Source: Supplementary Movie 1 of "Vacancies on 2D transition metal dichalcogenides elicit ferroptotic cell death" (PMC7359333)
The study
The authors make very thin nanosheets of several layered materials, including tungsten disulfide (WS2), add them to cultured human bronchial epithelial cells (BEAS-2B) and macrophage-like cells (THP-1), and test how the cells respond and which properties of the material matter.

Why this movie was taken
It follows the shape and behaviour of live cells over time under a time-lapse microscope, with WS2 nanosheets added. Two companion movies show cells given reference drug treatments, for comparison. This is a single greyscale transmitted-light view with no fluorescent marker. The cells are probably BEAS-2B, but the paper does not say so for this movie. WS2 is present as particle agglomerates in the culture. An orange arrow is drawn on the frames; its meaning is not explained. The WS2 dose, frame interval, total duration and scale are not given for this movie, and no clock or scale bar is visible in the two frames checked.

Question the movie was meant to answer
How do the shape, position and behaviour of cells change, if at all, over time in the presence of WS2 nanosheets?

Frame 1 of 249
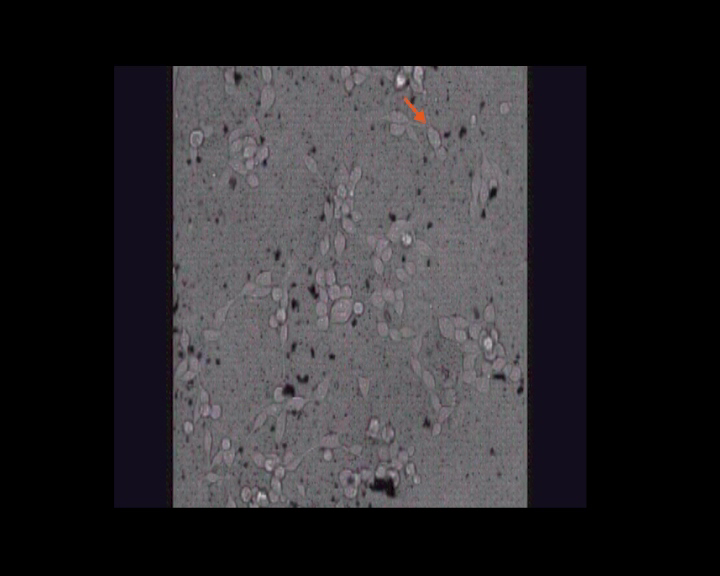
These are adherent human cells, probably BEAS-2B bronchial epithelial cells, sharing their substrate with agglomerated WS2 nanosheets. Such cells normally hold themselves flat through integrin adhesions and an actin cytoskeleton, crawl by extending and retracting protrusions, and round up briefly to divide. They also take up particles by endocytosis, so sedimented WS2 could act at the plasma membrane or from inside. The experiment asks whether this exposure alters shape, movement or survival. Shrinkage with blebbing would point toward apoptosis, and swelling with membrane rupture toward lytic death, though shape alone cannot identify the pathway.

At the start, the culture is subconfluent and most cells look intact. Many are spindle-shaped or polygonal, and some draw out long, thin processes, which means they are anchored and under tension. Others gather in small clusters, and at least one is broad and well spread. A minority are rounded and refractile; these could be mitotic, loosely attached or already dying, and one frame cannot separate these. The light-absorbing WS2 lies as fine specks and larger clumps, mostly on bare substrate but with some against cells; uptake cannot be judged here. The arrow picks out an elongated cell touching a neighbour, with no obvious damage, so it is probably one to follow. The time since WS2 was added is unknown, so this is not necessarily an unexposed baseline.

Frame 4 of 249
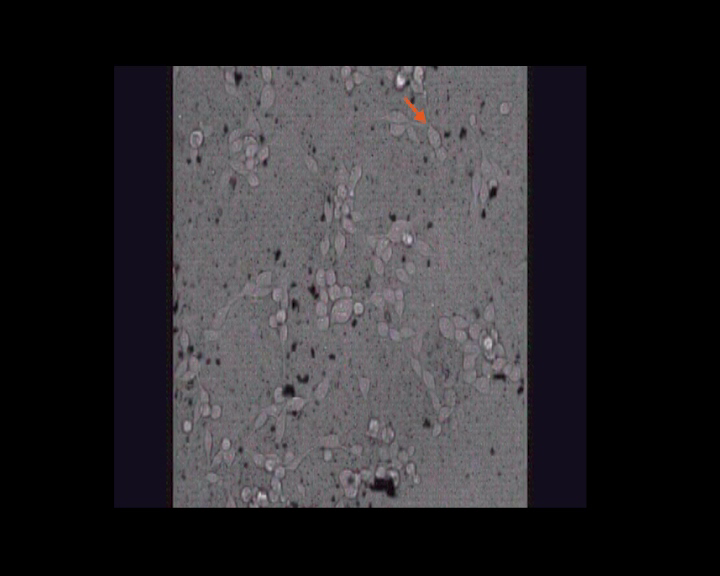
The cells remain adherent and largely keep their shapes over this short interval, so their adhesions and cytoskeleton still support spreading and tension beside WS2. Spindle cells keep their tapered ends, the arrowed cell stays elongated and in contact with its neighbour, and no wave of shrinkage, swelling or detachment appears. The large WS2 clumps stay essentially in place, including those touching cells, so these frames show no uptake or dragging of them.

What does change is local. Cells in the compact cluster toward the upper left shift slightly against one another, which fits ordinary protrusion and contact remodelling. The small refractile cell resting against the broad, spread cell keeps its compact round outline; mitotic rounding, loose attachment or early injury could each hold a cell in this shape, and later frames must decide. A few frames without injury cannot exclude a slower response.

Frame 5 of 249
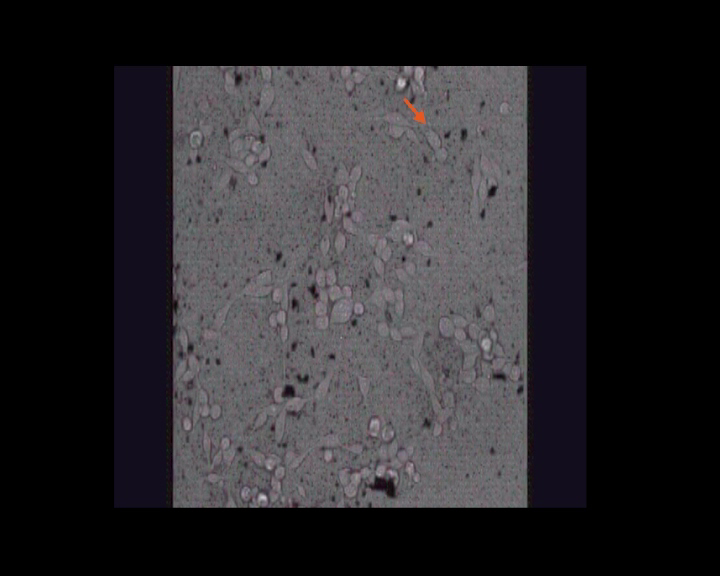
The cells are actively reshaping while still attached, so their actin-myosin cytoskeleton and adhesions keep working beside WS2. In the cluster around the bright refractile cell, near the rod-like WS2 clump, some plump neighbours become more angular, with concave edges drawn between contact points. That is the shape expected when a cell spreads and pulls against a few anchors. In the adjoining chain, spindle cells lengthen and slide into closer alignment, probably by crawling along one another. The large clumps stay put, so the cells are moving around them rather than visibly dragging them.

The arrowed cell remains elongated and attached, while the smaller cell at its lower end looks rounder; one frame cannot separate retraction from early mitotic rounding. The bright cell in the cluster stays refractile without clear division or rupture, and the small one beside the broad cell stays round. This remodelling looks like normal motility, and without an untreated control it cannot be attributed to WS2.

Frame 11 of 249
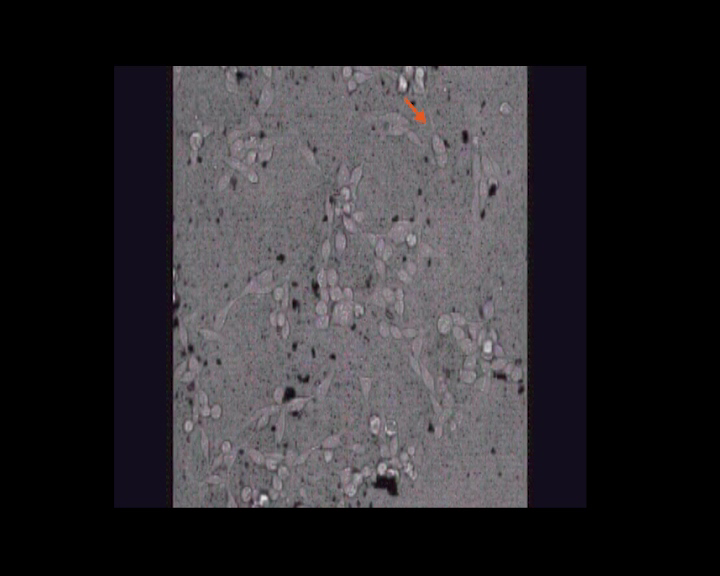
The cells keep crawling and reshaping, so adhesion turnover and actomyosin contraction still appear coordinated beside WS2. The arrowed cell and its lower companion shift away from the neighbouring group, widening the gap and leaving a thin process behind, probably a trailing adhesion or retraction fibre. The companion, rounder earlier, lengthens again alongside it, so its rounding was probably a passing change of shape during migration; no division was seen.

In the compact cluster toward the upper left, cells loosen and lengthen outward, and the broad cell becomes more angular, probably as it pulls on new anchor points. The small cell against it changes from round to notched and then lumpy, so blebbing becomes possible, though an uneven, loosely attached cell could look the same. The brightest cell in the right-hand cluster becomes more elongated and blocky without separating into daughters. There is still no general rounding or lysis.

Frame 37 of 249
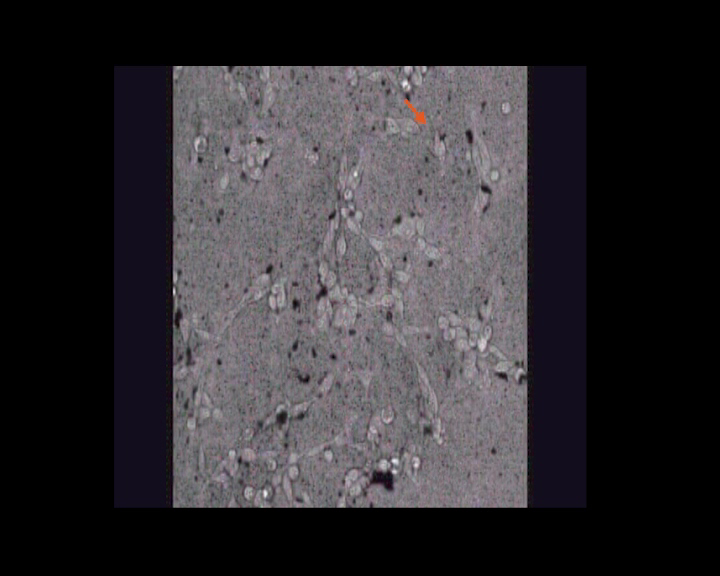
The cells are now exerting enough force to move WS2 as well as themselves. The large clump among the crossing spindle cells is pulled along and packed more compactly as they crowd together, and the one between the upright cells below and to the right of the arrow is reshaped, while clumps on bare substrate barely move. This difference points to adhesion and actomyosin pulling rather than fluid flow, and updates the earlier view that clumps stay put. Internalisation remains unproven.

Cells also line up into strands, and thin bridges now join the central cluster to its neighbours, so motility persists. The lumpy cell beside the broad cell becomes smooth and round, then less refractile within the group, which weakens my blebbing reading.

Injury may be starting elsewhere: an isolated spindle cell right of the upper-left cluster retracts late and becomes lumpy, possibly blebbing. The arrowed pair narrows to one slender profile, probably by overlap or retraction; its fate is unresolved.

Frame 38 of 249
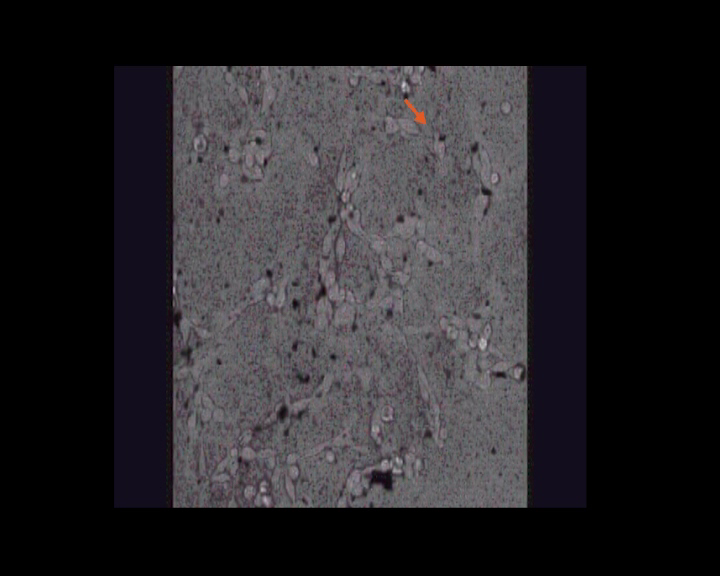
The cells keep remodelling, and they change more in this single step than in any other, at the same moment as the illumination drops. The recording was therefore probably interrupted here, and fast movement should not be inferred. The isolated lumpy cell right of the upper-left cluster now has a smooth, oval outline beside its WS2 speck. This weakens my suggestion of apoptotic blebbing and makes transient blebbing during retraction more likely, but one frame cannot show recovery.

Below the arrow, the two plump cells near the central chain draw together into one longer outline, probably by flattening along each other; fusion cannot be inferred. Among the upright cells on the right, the upper WS2 clump has travelled down along a cell's flank toward the lower one, and the lower clump nearly meets a smaller deposit on the edge of the cell beneath. Both fit transport by cells that grip the particles, though not necessarily uptake. The arrowed profile stays slender and attached, with WS2 at its upper end.

Fainter intercellular bridges and lower refractility here follow the dimming and are not evidence of broken contacts or lysis. No widespread rounding or detachment appears.

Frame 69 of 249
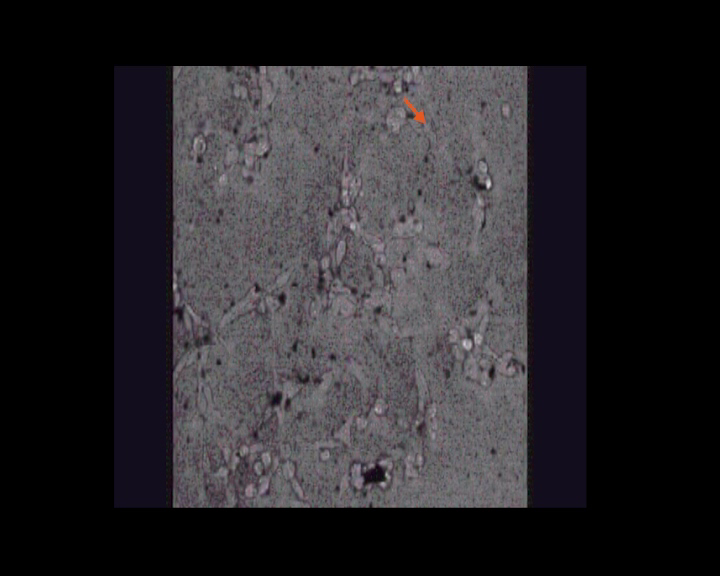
The cells are contracting around WS2 and gathering it, so the earlier sign of particle displacement becomes much stronger. Among the upright cells on the right, the upper clump is carried down until the two clumps meet, and the upper cells shorten into a compact, refractile group while the lower cell stays elongated. Around the largest clump, near the bottom, neighbouring cells close in until they nearly ring it. Clumps on bare substrate hardly move over the same time, so adhesion to the particles plus actomyosin pulling is the likely mechanism; attempted uptake is possible but unproven.

Beside the arrow, the slender cell shifts toward the neighbouring pair and flattens into a very thin sheet, seen mainly by its fine edges, while its WS2 passes to that pair, which rounds up. The cell has spread out rather than vanished.

The isolated cell right of the upper-left cluster alternates between smooth and lumpy outlines. It then leaves its WS2 speck within a single frame, and a similar lumpy round body appears against the central network, about two cell widths away. Recoil along a stretched process explains this best, so it was probably still attached and under tension. Elsewhere, spindle cells around the crossing-point clump become multipolar and the left strand lengthens, so spreading and motility persist.

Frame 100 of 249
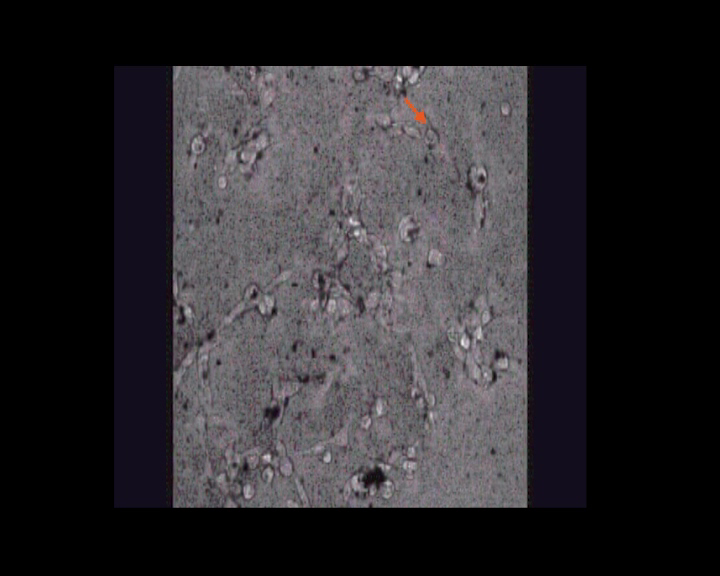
The cells are now drawing WS2 inside their outlines, which strengthens the case for uptake. The flat cells beside the central network contract around nearby specks into one rounded profile with a dark interior. Among the upper upright cells on the right, part of the gathered clump comes to lie inside a rounded outline. A plump cell at the end of the left strand rounds up with its particles still at its rim, which shows attachment only. Actin-driven engulfment is plausible in the first two, but particles lying on or under a cell would look the same in transmitted light.

More cells also round up: the broad cell right of the central network compacts early, and several at the network's base follow late. Adhesion loss or early injury is possible, but no rupture is visible, and other cells stay spread or align into the long left strand.

Near the arrow, the neighbouring pair resolves into a chain of smaller bodies. The thin, flattened cell at the arrow narrows and, at the very end, draws itself up into an oval body in the same place. No other cell is seen arriving, so this is probably the arrowed cell rerounding from its flattened state.

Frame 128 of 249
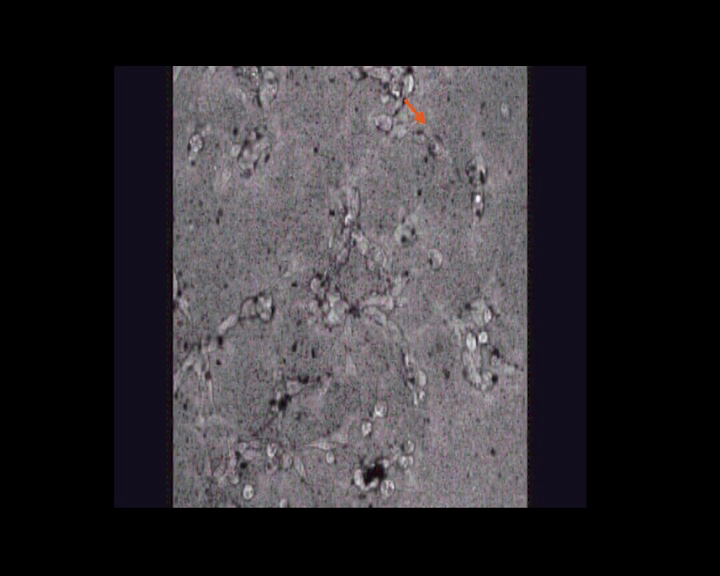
The cells are still remodelling both their network and the WS2, and some of the rounding noted earlier reverses. At the base of the central network, cells right of the WS2 clump lengthen late and join a strand running down to the column below; under the upper-left cluster, a small round cell flattens into a spindle. Fatal detachment would not allow such respreading, so their rounding was probably temporary contraction.

The profile beside the central network that seemed to enclose WS2 loses its round outline, and its specks separate. This weakens my uptake reading there: it may have relaxed its grip, though injury could also reduce its refractility. The crossing-point clump shifts upward as a thin process stretches behind it, consistent with cell traction. Beside the arrow, the oval cell stays rounded.

Other cells look less well. The lower upright cell shortens and develops an intensely refractile core, but it keeps an elongated outline, with WS2 at its lower end. The pair of round cells above the largest clump become coarsely lumpy. Apoptotic shrinkage or blebbing is possible, but transient contraction, mitotic rounding or loose attachment remains an alternative.

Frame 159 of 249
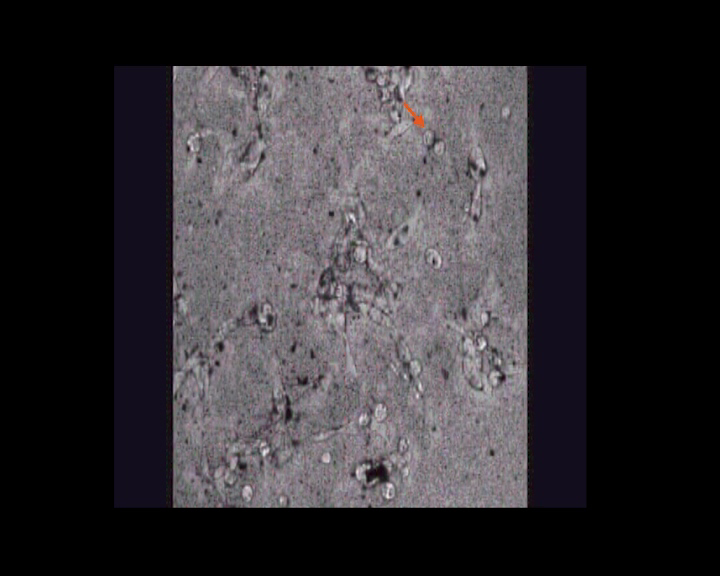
At least one cell appears to complete division in the presence of WS2. Beside the arrow, the oval cell becomes a single round body, holds that shape for nearly twenty frames, then within about two frames is replaced by two similar, smaller round cells side by side. Mitotic rounding followed by cytokinesis explains this sequence best; no second cell is seen approaching, and a neighbour that had touched it withdraws first. If, as seems likely, it is the arrowed cell that flattened and rerounded, then earlier contact with WS2 did not stop it dividing.

The lower upright cell, which I suspected of apoptotic shrinkage, stretches back into a spindle, so transient contraction is more likely. The profile beside the central network also lengthens into a spindle with its specks still inside its outline, which weakens my injury reading and again favours uptake or firm surface attachment.

The central network contracts, closing its inner gap and concentrating WS2 among crowded cells, while a cell at the crossing-point clump elongates with particles along its flanks. The lumpy pair stays rounded, without visible rupture, so its state remains unresolved.

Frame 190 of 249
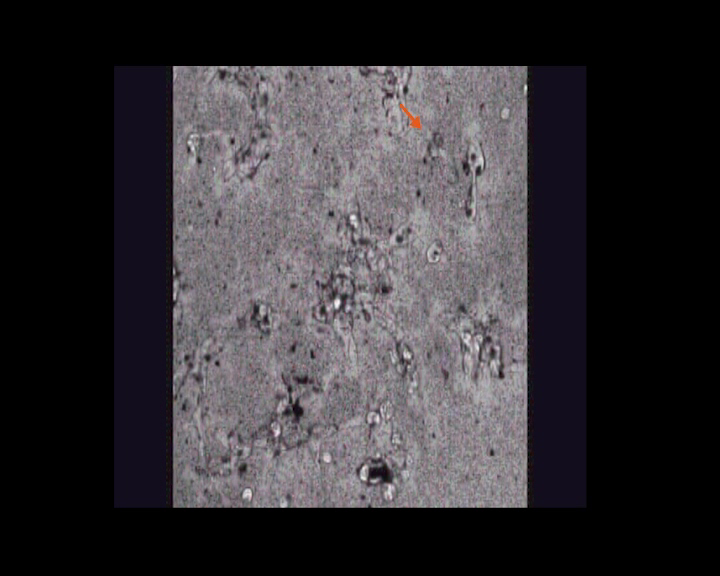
Some cells now seem to be losing integrity, after much of the earlier rounding had proved reversible. Beside the arrow, the two presumed daughters stay round and paired, then slide over one another and darken into a small, ragged body with granules and a refractile lobe, instead of spreading as healthy daughters normally would. Membrane failure or fragmentation is probable, though poor flattening is possible; the pathway cannot be read from shape. If they are daughters, death followed division rather than preventing it.

The strand cell holding WS2 also loses its smooth, refractile outline, while an isolated bright body stays sharp, arguing against defocus alone. Others do not follow: the speck-bearing spindle beside the central network shortens but keeps a clear outline around its WS2, and the upper of the two lumpy cells stays irregular inside an intact rim.

Other cells still generate force: near the crossing-point clump, processes first link separate WS2 deposits and extend toward the lower strand, then look more broken, and the speck-bearing cell right of the arrow draws out a thin tether to its neighbour. Without a control, WS2 cannot be blamed from this movie.

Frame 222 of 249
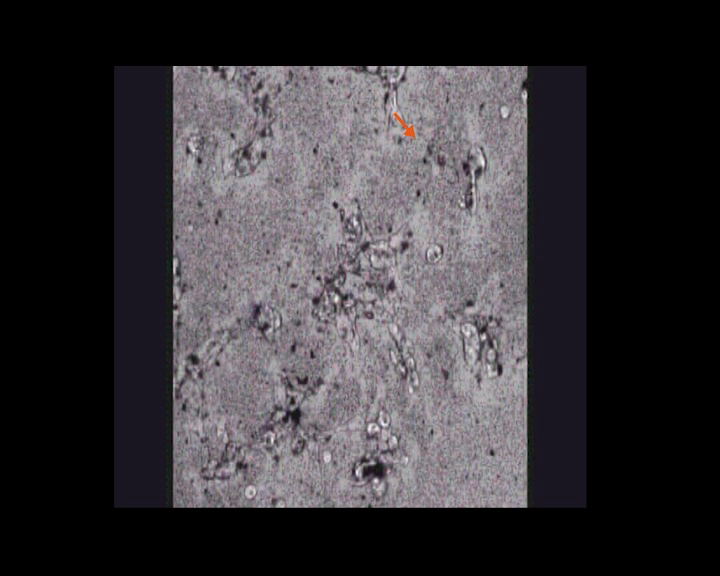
The culture is splitting into cells that still pull and respread and cells that are rounding or breaking up. Below the crossing-point WS2 clump, the lower strand holds together at first, then breaks late into rounded, lumpy bodies, leaving only a faint bridge to the round cells above the largest clump. The long left strand persists, but its cells shorten into a beaded chain. Lost adhesion with continued contraction would explain this; early death is possible.

Beside the arrow, the ragged body loses its last refractile lobe, shows briefly as a broad, pale outline, then gives way to clumps of dark granules. Swelling followed by membrane failure would produce this order and supports fragmentation, though a very thin living cell could look similar.

The strand cell holding WS2 regains a broad, clear outline, with most of the particles now at one edge. My loss-of-integrity reading there was premature, and engulfment looks less secure; swelling before lysis remains an alternative to recovery. Elsewhere, a cell in the central network spreads between several anchors, one of them the speck-bearing spindle, and cells in the column below it lengthen, so active force generation persists. The tethered cell right of the arrow draws its lower end upward as its process becomes beaded, probably through retraction.

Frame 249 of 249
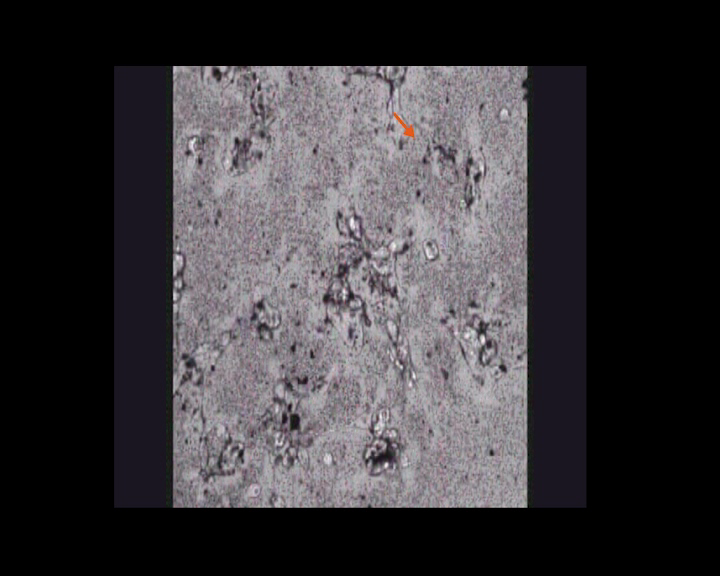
The cells are still generating force at the end, and much of it goes into gathering WS2. The largest clump, near the bottom, is drawn upward by about one round-cell width as the round cells above close onto it, most quickly midway through, leaving a compact, lobed group around a dark core. Adhesion plus actomyosin contraction fits best; engulfment remains unproven. A bright round cell clinging beneath this clump becomes lobed and loses its round, refractile outline in the last few frames; rupture is possible, but it may have been drawn in and flattened. The central network also tightens around its particles, while a spindle at its base carries a dark speck within its outline.

Beside the arrow, the scattered specks regather into a ragged cluster that shifts toward the tethered cell. This weakens my reading of final fragmentation: a thin living cell may have persisted, or a neighbour may be pulling the debris. The beaded tether shortens and thickens as its two ends draw together.

The upper-left cluster darkens and loses its clear outline, so injury is possible there, while the upper upright cell becomes more angular. By shape, the culture ends as a contracted, WS2-laden mixture without wholesale lysis; without a control, neither harm nor safety can be assigned to WS2.

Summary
Adherent human cells, probably BEAS-2B, hold their shape through adhesions and actomyosin tension, and here they share their substrate with WS2 agglomerates. No clock is visible, so times are frame numbers. From frames 1 to 11 the cells are mostly spindle-shaped or polygonal, and they crawl and remodel contacts while large clumps stay put. By frame 37 cells displace WS2, and by frame 69 they contract around it: the upright cells on the right draw two clumps together and others nearly ring the largest clump. From frames 100 to 159 cells round up, but several respread, and specks lie within some outlines. The arrowed cell flattens (about frames 43 to 96), rerounds near frame 100 and, at about frame 151, probably divides in two. By frame 190 that pair has become a ragged body, which turns to granules and regathers as a dark cluster by frame 249. The lower strand breaks by frame 222; the left strand persists as a beaded chain. At the end, contracted, WS2-laden clusters dominate, though some elongated cells remain.

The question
The movie answers the question partly. It clearly shows that shape and position change: separate, smooth spindle and polygonal cells (frames 1 and 11) give way to cells gathered around WS2 (frame 69) and then to fewer distinct outlines within irregular, particle-laden clusters (frame 249). Motility persists, and rounding is often reversible (frames 128 and 159). Injury is probable in a few cells from frame 190, but no wholesale lysis is seen. The movie cannot show that WS2 caused these changes, because it has no untreated control, nor identify a death pathway without viability or pathway markers. The companion drug-treated movies show why: in Supplementary Movie 3 cells also contract into compact, bleb-covered clusters, and in Supplementary Movie 2 the arrowed cell rounds and then collapses into a pale, granular remnant. Neither appearance is therefore peculiar to WS2. A probable break in the recording between frames 37 and 38, repeated frames after frame 209, and drifting contrast make rates and late loss of refractility uncertain.

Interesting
First, the cells collect WS2 (frames 37, 69 and 249). Clumps touching cells move by one to several cell widths while isolated clumps on bare substrate barely move, so adhesion and traction probably concentrate each cell's dose locally. I am fairly sure of the movement, less so of the mechanism. Myosin or integrin inhibition with particle tracking would test it.

Second, specks come to lie within cell outlines (frames 100 and 159), and the spindle beside the central network keeps its specks to the end, but the strand cell holds its particles at its rim (frames 100 and 222). This could be uptake, or surface attachment. My confidence in uptake is low to moderate. Confocal sections with a membrane dye, or electron microscopy, with and without actin or endocytosis inhibitors, would decide.

Third, the presumed daughters beside the arrow stay round and then turn ragged (frames 159 to 249), and the arrow moves slightly as if to follow them. Cells may divide but fail to respread, perhaps because mitotic exit is a vulnerable period. Confidence is low, as this is one pair. Tracking many divisions with histone and membrane-integrity reporters, with and without WS2, would test it.

